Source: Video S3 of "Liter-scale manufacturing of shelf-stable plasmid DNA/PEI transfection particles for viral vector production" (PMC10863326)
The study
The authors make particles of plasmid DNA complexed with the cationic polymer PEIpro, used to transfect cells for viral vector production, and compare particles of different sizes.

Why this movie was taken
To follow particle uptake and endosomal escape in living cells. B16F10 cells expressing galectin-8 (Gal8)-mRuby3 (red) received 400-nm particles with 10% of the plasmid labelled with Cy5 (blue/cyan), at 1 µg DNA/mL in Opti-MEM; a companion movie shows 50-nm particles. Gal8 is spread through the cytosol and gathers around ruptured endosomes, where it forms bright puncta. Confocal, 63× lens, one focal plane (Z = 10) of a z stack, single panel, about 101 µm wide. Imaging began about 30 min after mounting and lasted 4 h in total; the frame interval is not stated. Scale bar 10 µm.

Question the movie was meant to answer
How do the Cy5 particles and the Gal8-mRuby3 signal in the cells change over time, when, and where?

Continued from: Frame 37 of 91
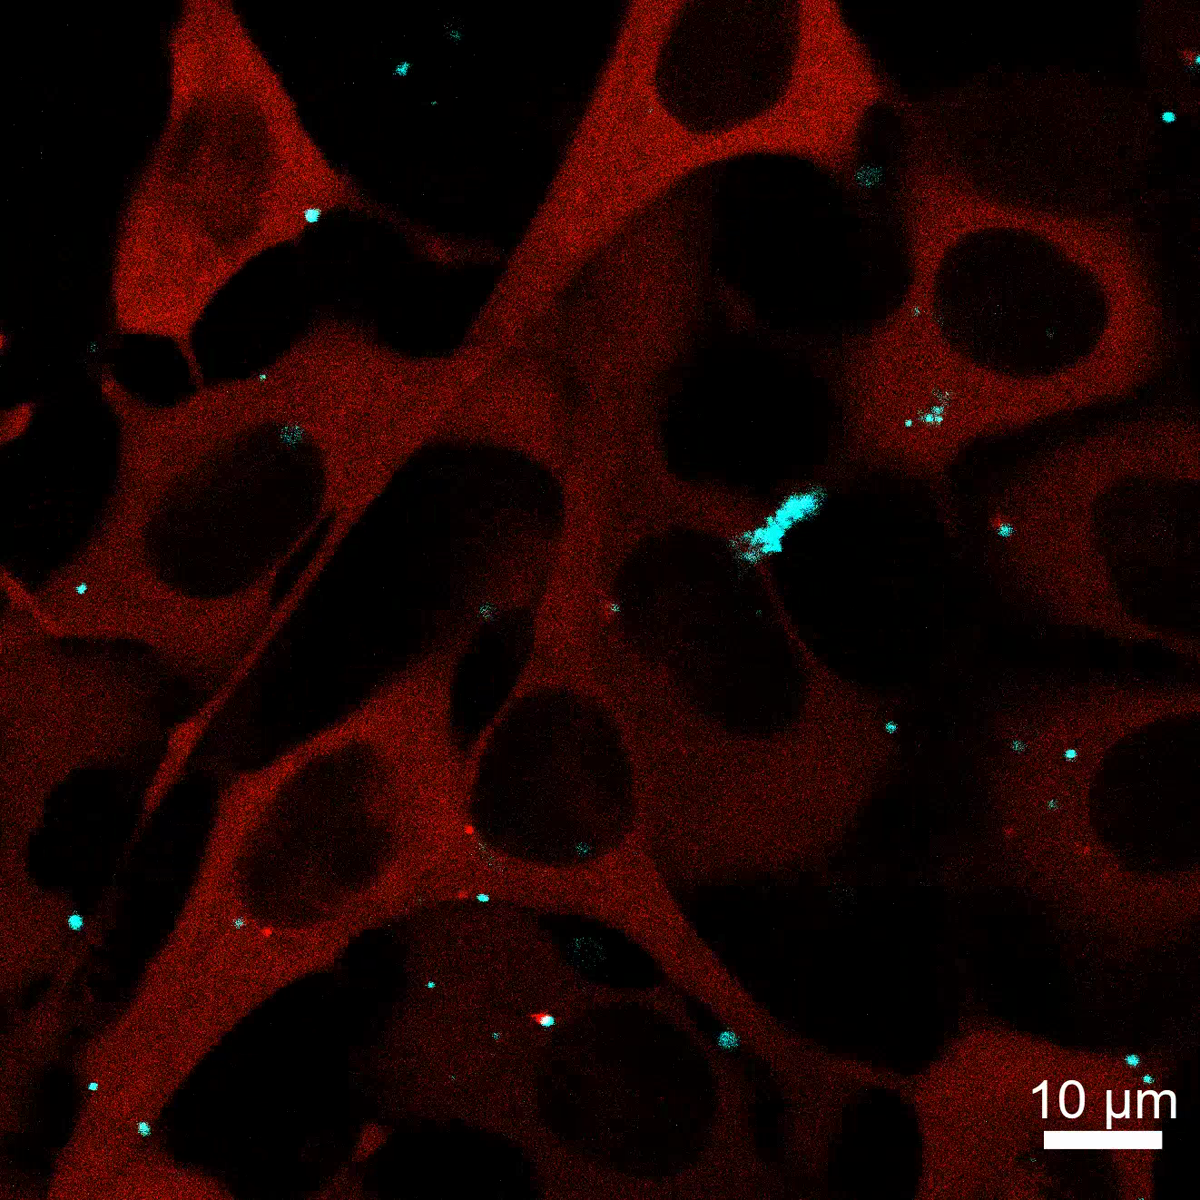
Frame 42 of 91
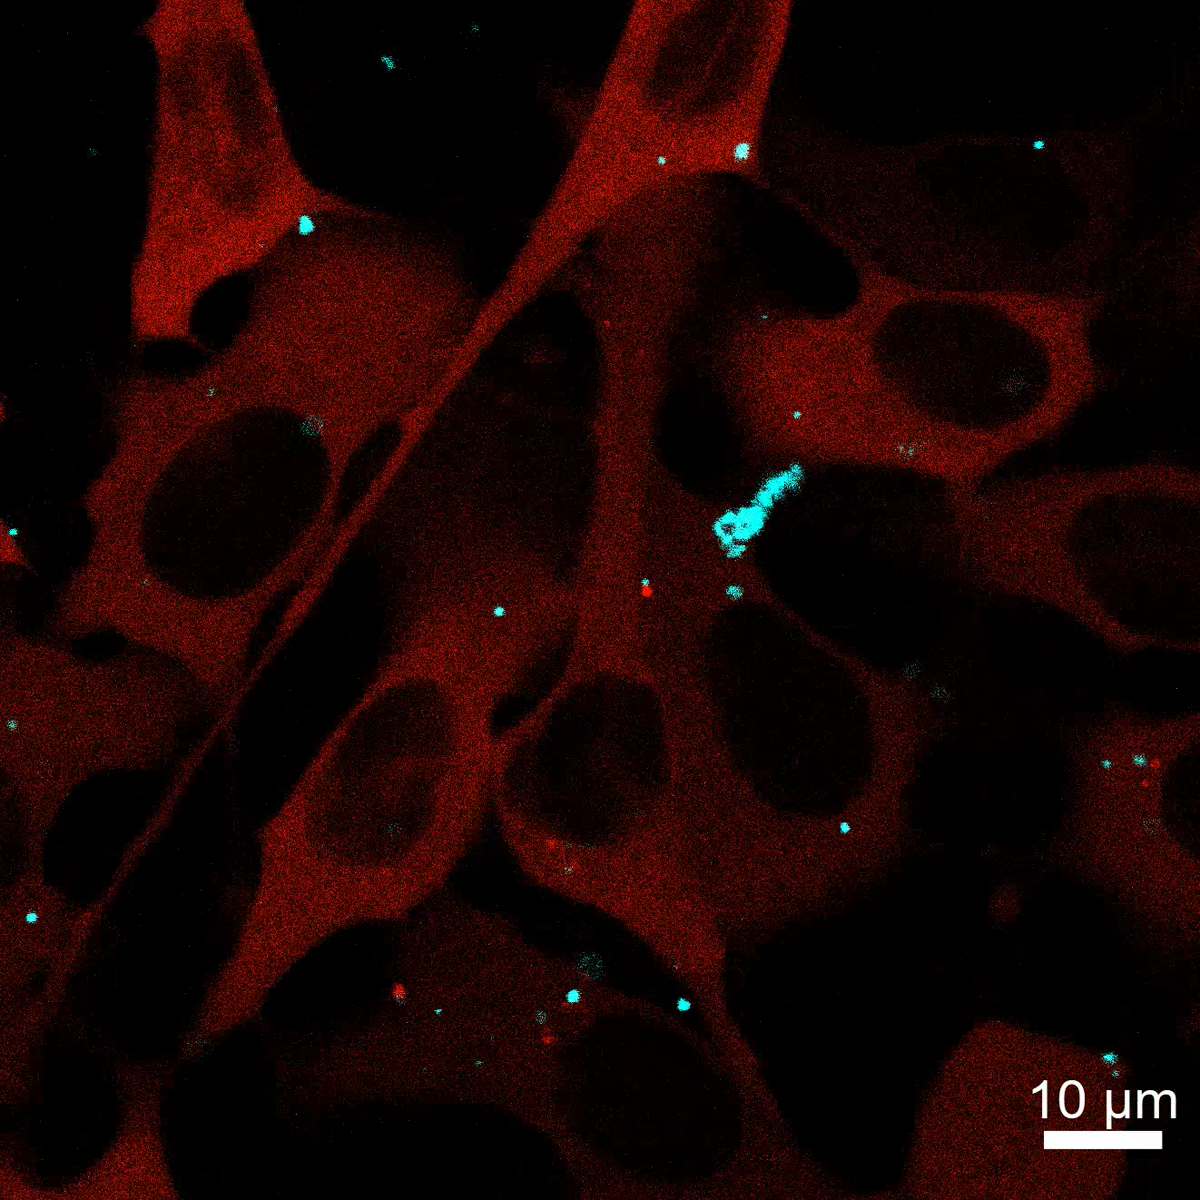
The bottom cell's endosomes are suffering further damage. A small particle lacking Gal8 in frame 37 has a Gal8 focus close by in frames 38–39. A focus there then persists, moving to the cell's margin by frame 42 with only faint Cy5, so a second endosome has probably torn. At this cell's earlier rupture, Gal8 covers the particle, fades, flares beside it in frame 40 and nearly vanishes. Such swings suggest depth drift more than repair.

At the third rupture, Gal8 strengthens sharply in frame 39 and Cy5 reappears within about 1 µm, switching sides over the next frames. That favours cargo tethered to the remnant or sharing one compartment, even as the nucleus moves several micrometres away.

The left cell's particle alternates between compact and diffuse without clear Gal8, so its earlier broadening was probably defocus.

The large aggregate remains Gal8-negative, one end opening into a loop. The departing neighbour has turned back toward it, while that cell's Cy5 cluster fades without showing escape.

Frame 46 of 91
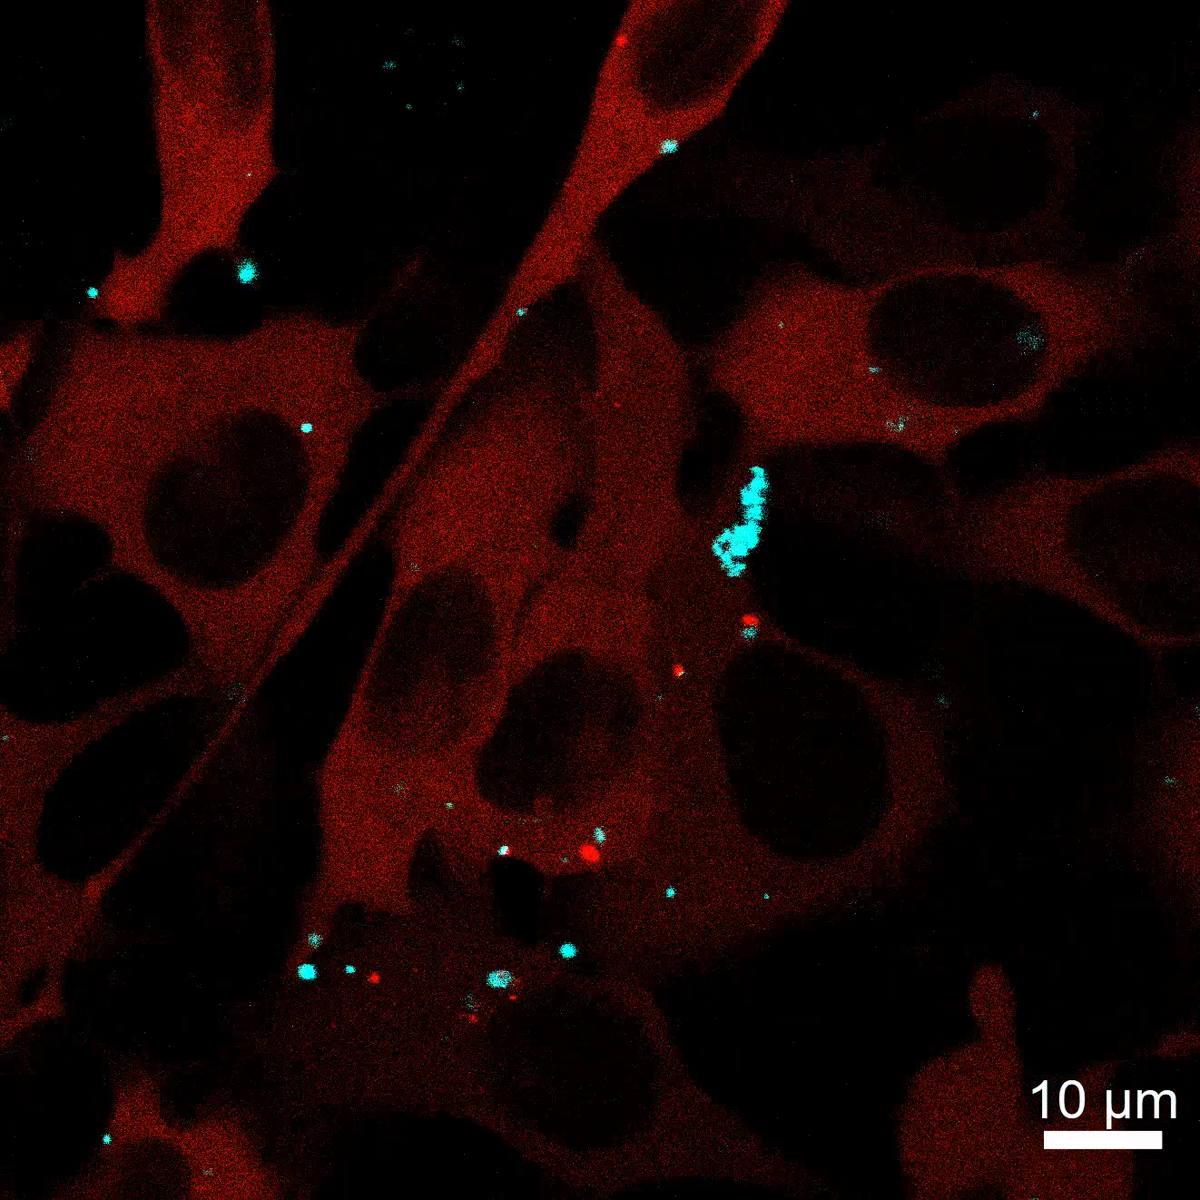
Another endosome has torn, close to the large aggregate. A small particle between that mass and the nearby nucleus lacks Gal8 in frame 42, then gains an adjoining focus in frame 43. The two stay about 1 µm apart through frame 46, so this cargo probably remains tethered or in one compartment. The aggregate itself pivots but stays Gal8-negative, as expected if it is mostly extracellular.

In the lower cell, a particle beside the nucleus is overlapped by Gal8 in frame 44, and strong foci persist there. This may be a fresh tear or the older damage returning to focus. The bottom cell's Gal8 flares beside a broad Cy5 particle in frames 43–45, then fades, again more like depth drift than repair. The third rupture's Gal8 moves about 7 µm toward the cell's nuclear region.

The left cell's rim particle becomes compact again without clear Gal8, arguing against dispersal. As the upper-left cell narrows, its margin particle ends up in the gap outside the visible cytoplasm, suggesting surface attachment, though a thin out-of-plane process could hold it.

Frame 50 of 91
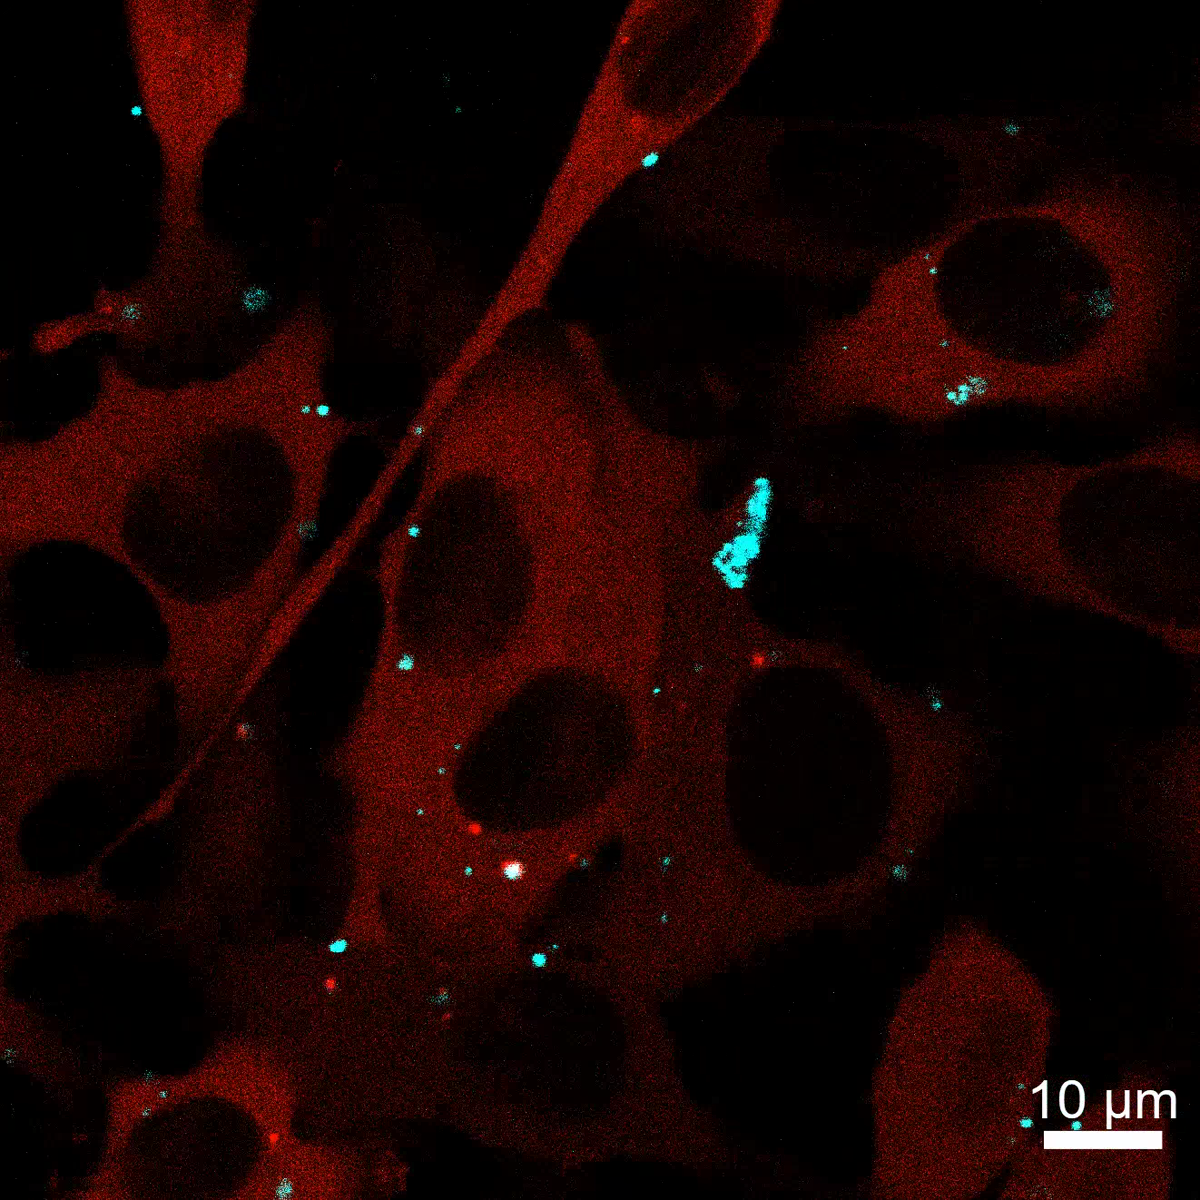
In the lower cell, cargo and damaged membrane draw closer together. The pair beside the nucleus travels about 7 µm, and its Gal8 and Cy5, at first 1–2 µm apart, overlap by frame 50. The particle therefore probably remains in or tethered to its torn compartment; a second Gal8 focus nearby may be a fragment. The rupture near the large aggregate likewise moves to the nuclear rim with faint Cy5 beside it.

Damage also appears in the bottom-left cell, where Gal8 foci come into view from frame 48, sometimes without adjacent Cy5, and possibly in the cell with the long thin process, where a faint focus lies near its margin particle. Foci without cargo fit lipid-nanoparticle work, in which many galectin-marked endosomes hold no detectable RNA (PMC12217163).

The upper-right cell moves away about 7 µm with its nucleus and Gal8-negative clusters, so these are cell-associated. Its diffuse Cy5 patch lies at the nuclear edge, but a large bright aggregate covers this nucleus at another depth in the projection. The patch is therefore probably out-of-focus light from it and no sign of nuclear entry. The other large aggregate stays behind.

Dim cytoplasm now surrounds the upper-left particle, weakening my surface-attachment reading.

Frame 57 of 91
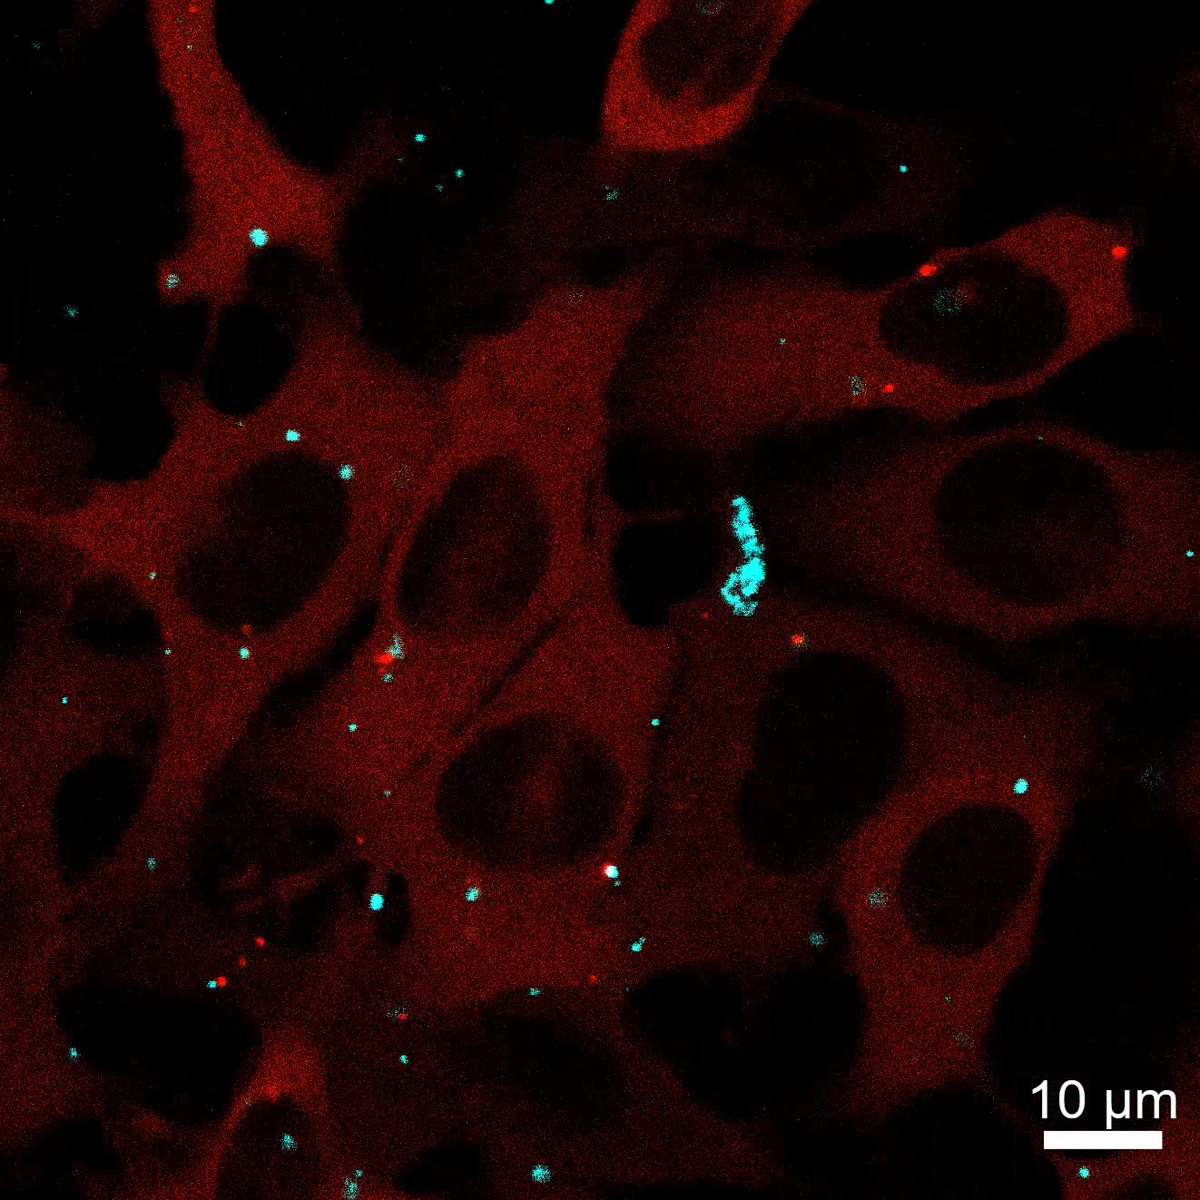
Endosomal damage now reaches cargo that had stayed Gal8-negative. In the cell beside the long thin process, a perinuclear particle gains an adjoining Gal8 patch in frame 51, within one frame interval. The two remain within about 2 µm through frame 57, so rupture has not visibly freed this cargo. In the left cell, a particle just below the nucleus gains a Gal8 focus about 2 µm away in frame 54; Gal8 stays within 1–3 µm in the next frames.

In the upper-right cell, Gal8 appears at the Cy5 cluster from frame 51; by frame 57 separate foci mark its nuclear rim and outer margin while the cluster fades. The projection follows this cluster back to the piece that left the large aggregate with this cell, so at least some aggregate material was internalized. Its fading fits loosening or depth drift. The diffuse Cy5 over the nucleus still lies beneath or above the larger out-of-plane mass.

The lower cell's older pair loses its Gal8 from view in frame 57, as Gal8 overlaps another particle at the nuclear rim, possibly a new tear. The left cell's two particles at the upper nuclear rim still lack clear Gal8, so perinuclear position alone does not bring rupture. The long process disappears from the plane as its cell body rounds, and the margin particle lags behind.

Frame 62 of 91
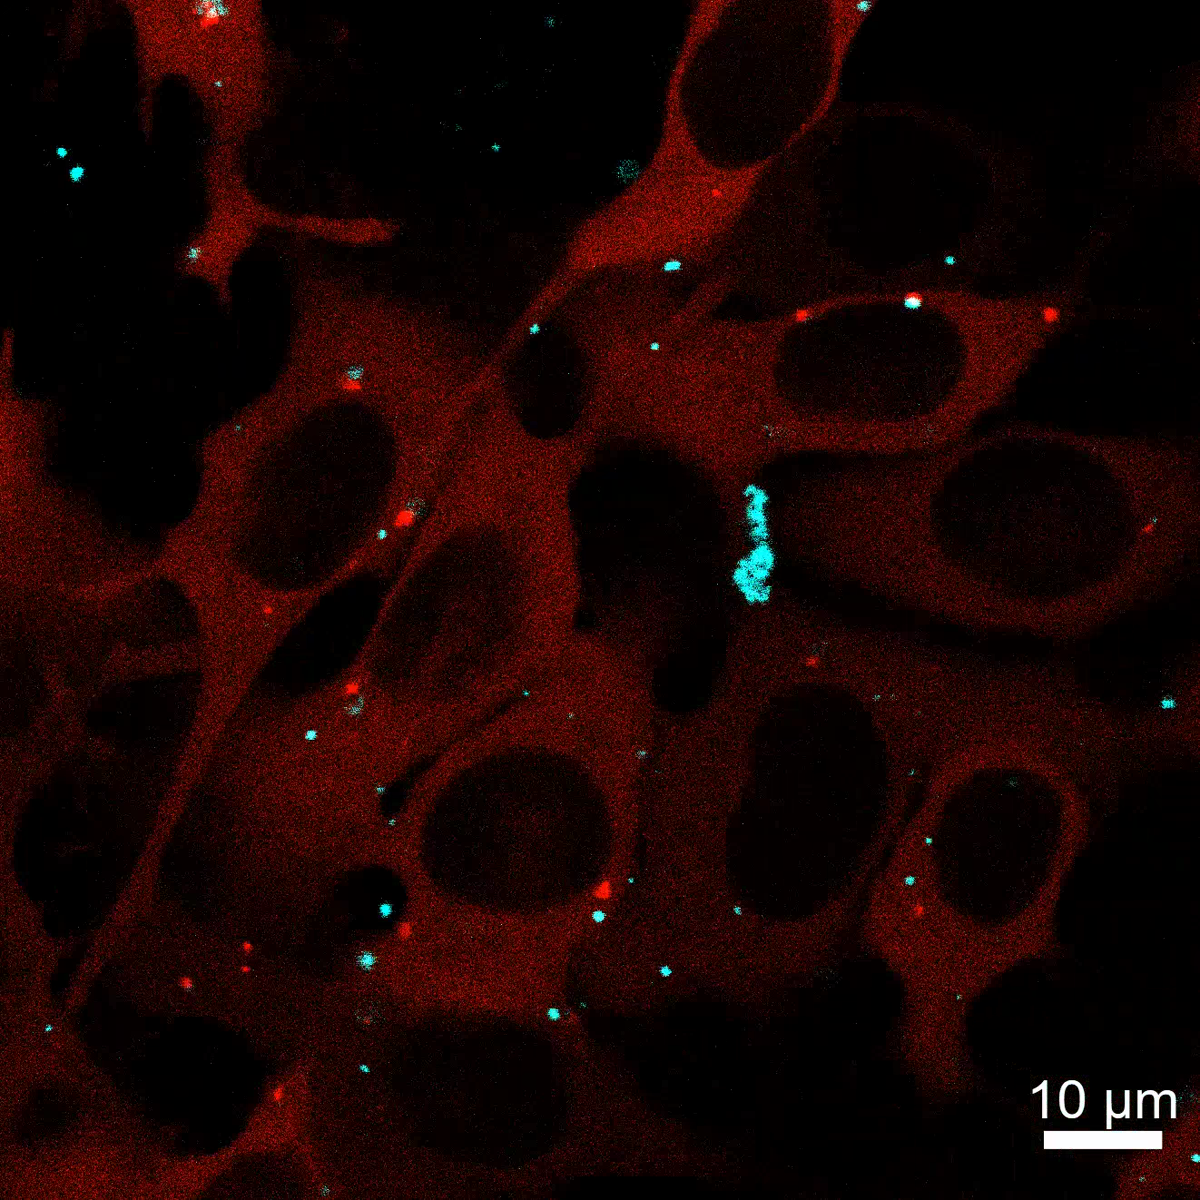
Rupture now comes in a cluster, including cargo that had long sat without Gal8 beside a nucleus. In the left cell, one perinuclear particle gains overlapping Gal8 in frame 58 and its companion an adjoining focus in frame 60, so neighbouring endosomes tear independently. By frame 62 both particles look grainy beside compact Gal8; loosening after rupture is plausible, though depth drift remains possible.

Below the lower cell's nucleus, Gal8 returns to the older pair's particle in frame 58 after a single frame's absence, too brief for repair: membrane and cargo had only drifted in depth. Gal8 also persists near the rim particle there, supporting that tear. The upper-left cell's bright particle travels along its process and probably reappears broad and Gal8-positive in frame 61. Gal8 also forms beside Cy5 in the lower-right cell.

A compact, Gal8-positive particle appears at the upper-right cell's nuclear rim in frame 60 as the diffuse Cy5 leaves the plane. The projection still shows the large mass over this nucleus, now broken into clumps with Gal8 among them, so the cell has probably engulfed part of it and torn some of those endosomes. A thin process reappears from the upper cell, so it had not simply retracted. The large aggregate between the cells stays Gal8-negative.

